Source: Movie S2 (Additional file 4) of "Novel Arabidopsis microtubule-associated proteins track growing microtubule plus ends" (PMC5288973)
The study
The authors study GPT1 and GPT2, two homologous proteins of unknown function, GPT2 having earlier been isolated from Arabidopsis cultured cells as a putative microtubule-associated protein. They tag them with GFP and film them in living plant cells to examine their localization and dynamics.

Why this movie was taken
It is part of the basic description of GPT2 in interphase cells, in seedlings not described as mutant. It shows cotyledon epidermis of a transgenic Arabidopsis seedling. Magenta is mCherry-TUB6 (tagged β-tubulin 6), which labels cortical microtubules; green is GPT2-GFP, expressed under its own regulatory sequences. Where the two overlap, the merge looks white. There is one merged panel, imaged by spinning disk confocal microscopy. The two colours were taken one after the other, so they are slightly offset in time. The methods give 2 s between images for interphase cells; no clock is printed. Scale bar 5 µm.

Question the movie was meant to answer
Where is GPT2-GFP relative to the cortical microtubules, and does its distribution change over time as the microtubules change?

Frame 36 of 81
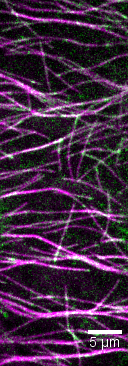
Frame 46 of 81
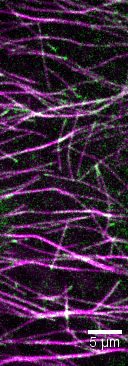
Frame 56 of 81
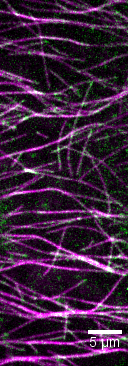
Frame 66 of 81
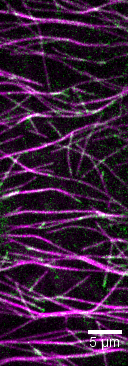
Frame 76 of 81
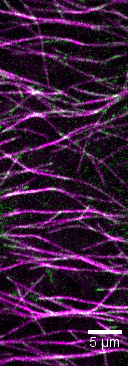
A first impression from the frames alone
A free microtubule end pauses in open cortex, loses tip GPT2, and regains it as growth resumes, without catastrophe. Seen: at frames 49-51 the end below the bundle has a GPT2-rich tip. Around frames 53-56 the tip is mostly mCherry-TUB6 and barely moves, with no crossing microtubule at the end. At frame 58 GPT2 signal is back at the tip, and the end advances roughly 2 µm by frame 65 with GPT2 toward it. The notes describe loss followed by collapse, and weak-GPT2 pauses at crowded sites. This looks like a cleaner off-on cycle on one isolated end. Inference: GPT2 tip binding tracks the growth state reversibly, and its loss does not commit the end to shrinkage. If the return slightly precedes elongation, GPT2 could be part of the restart. Caution: the frame 58 signal is hook-shaped and extends off the microtubule, so a drifting GFP body may contribute.

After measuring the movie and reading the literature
Growing-end protein fades during stall, returns with regrowth
On one plant microtubule, a protein that marks growing ends faded as growth slowed; the end slipped back by less than a micrometre and then regrew with the protein back on its tip, a small version of the off-and-on switching the paper already describes.

Plant microtubule plus ends switch between growth, shortening and stalls, and GPT2 marks growing ends. The reader saw one end that seemed to pause in open cortex, lose GPT2, regain it and grow again without shrinking.

What could not be tested comes first. Whether GPT2 returns before growth, and whether it helps restart, would need faster simultaneous imaging and mutants lacking GPT1/2. A repeat in the spr1 movie was not found on two microtubules, where neighbours confounded tracking.

The loss and return are real on this one end. Tip GPT2 was 49-81 above background at frames 49-51, 13-30 at frames 53-57 and 47-90 at frames 58-64; empty cortex never exceeded 24.2. The result holds for four window choices, and bleaching, drift and focus do not explain it. The frame 58 hook lies on the microtubule axis and moves with the tip.

The "pause without catastrophe" needs correcting. GPT2 faded while the end was still growing slowly. The end then drew back by about 0.3-0.5 um and regrew faster. A very short catastrophe and rescue is the best reading; a 2-4 pixel retraction leaves some room for a stall.

I measured three hand-chosen ends in this movie. GPT2 faded before or at shortening in 3 of 3, and returned with regrowth in the 2 of 2 that were rescued; one collapsed. The small retraction was seen in 1 of 3. Not every measurement agrees: the upper end's automated track showed no link between GPT2 and speed, partly because it jumped at a crossing, and the collapsing end had weak GPT2 in some growing frames.

Order of return is unresolved: correlations are equal at lags of -1 to +1 frame, and the paper used both colour orders without saying which applies here.

The paper already reports loss at catastrophe and return at rescue, plotted for GPT1, and calls GPT2 similar but weaker. Its GPT2 kymograph, from this experiment, shows only steady growth. In vitro, EB signal tends to decline before catastrophe and caps survive brief shortening. Arabidopsis rescue is frequent.

Conclusion: a real, slightly misdescribed single event, adding an unplotted GPT2 example to a known rule. That GPT2 loss does not commit an end to full collapse is shown for this end only.

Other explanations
1. True pause with GPT2 off and no shortening (the reader's reading): about 12%. For: the end tapers at f53-55, so position is uncertain. Against: threshold, split fit, integrated length and fixed windows all show shortening.
2. End leaves the focal plane and returns: about 5%. For: red tapers at f53-55. Against: red in the tip window stays at 37-54 while GFP falls several-fold; field focus unchanged.
3. Drifting GFP body creates the f58 return: about 2%. For: broad f58-59 spot and a separate stationary green spot nearby. Against: on axis and moving with the tip to f64.
4. Bleaching or noise: about 1%. Against: field GFP fell only about 7%, the signal recovers, on phases exceed the null maximum.

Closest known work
Nearest: PMC5288973 (source, opened). Same: tip protein lost at catastrophe and back at rescue, plotted for GPT1 and stated for GPT1/2. Left as new: one unplotted GPT2 cycle with a sub-micrometre retraction, and GPT2 fading before or at shortening in 3 of 3 hand-chosen ends.
PMC4829430 (Duellberg 2016, passages opened): the EB binding region tends to shrink before catastrophe, ends slowly shorten by a mean 220 nm before catastrophe after washout, and the cap withstands short depolymerisation episodes. Differs: in vitro, EB/Mal3, not plant GPT2.
PMC4715342 (passages opened): free and encounter-based catastrophe and pauses of Arabidopsis cortical ends; no GPT2.
PMC6124560 (passages opened): Arabidopsis catastrophe about 0.78/min, rescue about 1.15/min, so short episodes are expected; no GPT2.
Other search hits read only as snippets.

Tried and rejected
The error-function tip fit hit its width bound and used a misplaced bundle position; replaced by thresholds, split fit, integrated length and fixed windows. Tip values after f64 are unusable (other microtubules). Upper end: automated tip jumped at a crossing near 4.6 um and gave no GFP-velocity correlation (0.05); re-measured with fixed windows, where the cycle is visible but noisy. Movie S7: microtubule 'C' had tip GFP 43 slow, 33 growing; 'A' 37 slow (1 frame) and 30 growing, then 30 slow and 26.5 growing after its crossing. These do not support the rule; the fit for C stayed on a bundle step and A crosses another microtubule, so they are inconclusive. A statement in my first version that GFP was always exposed after mCherry was withdrawn.

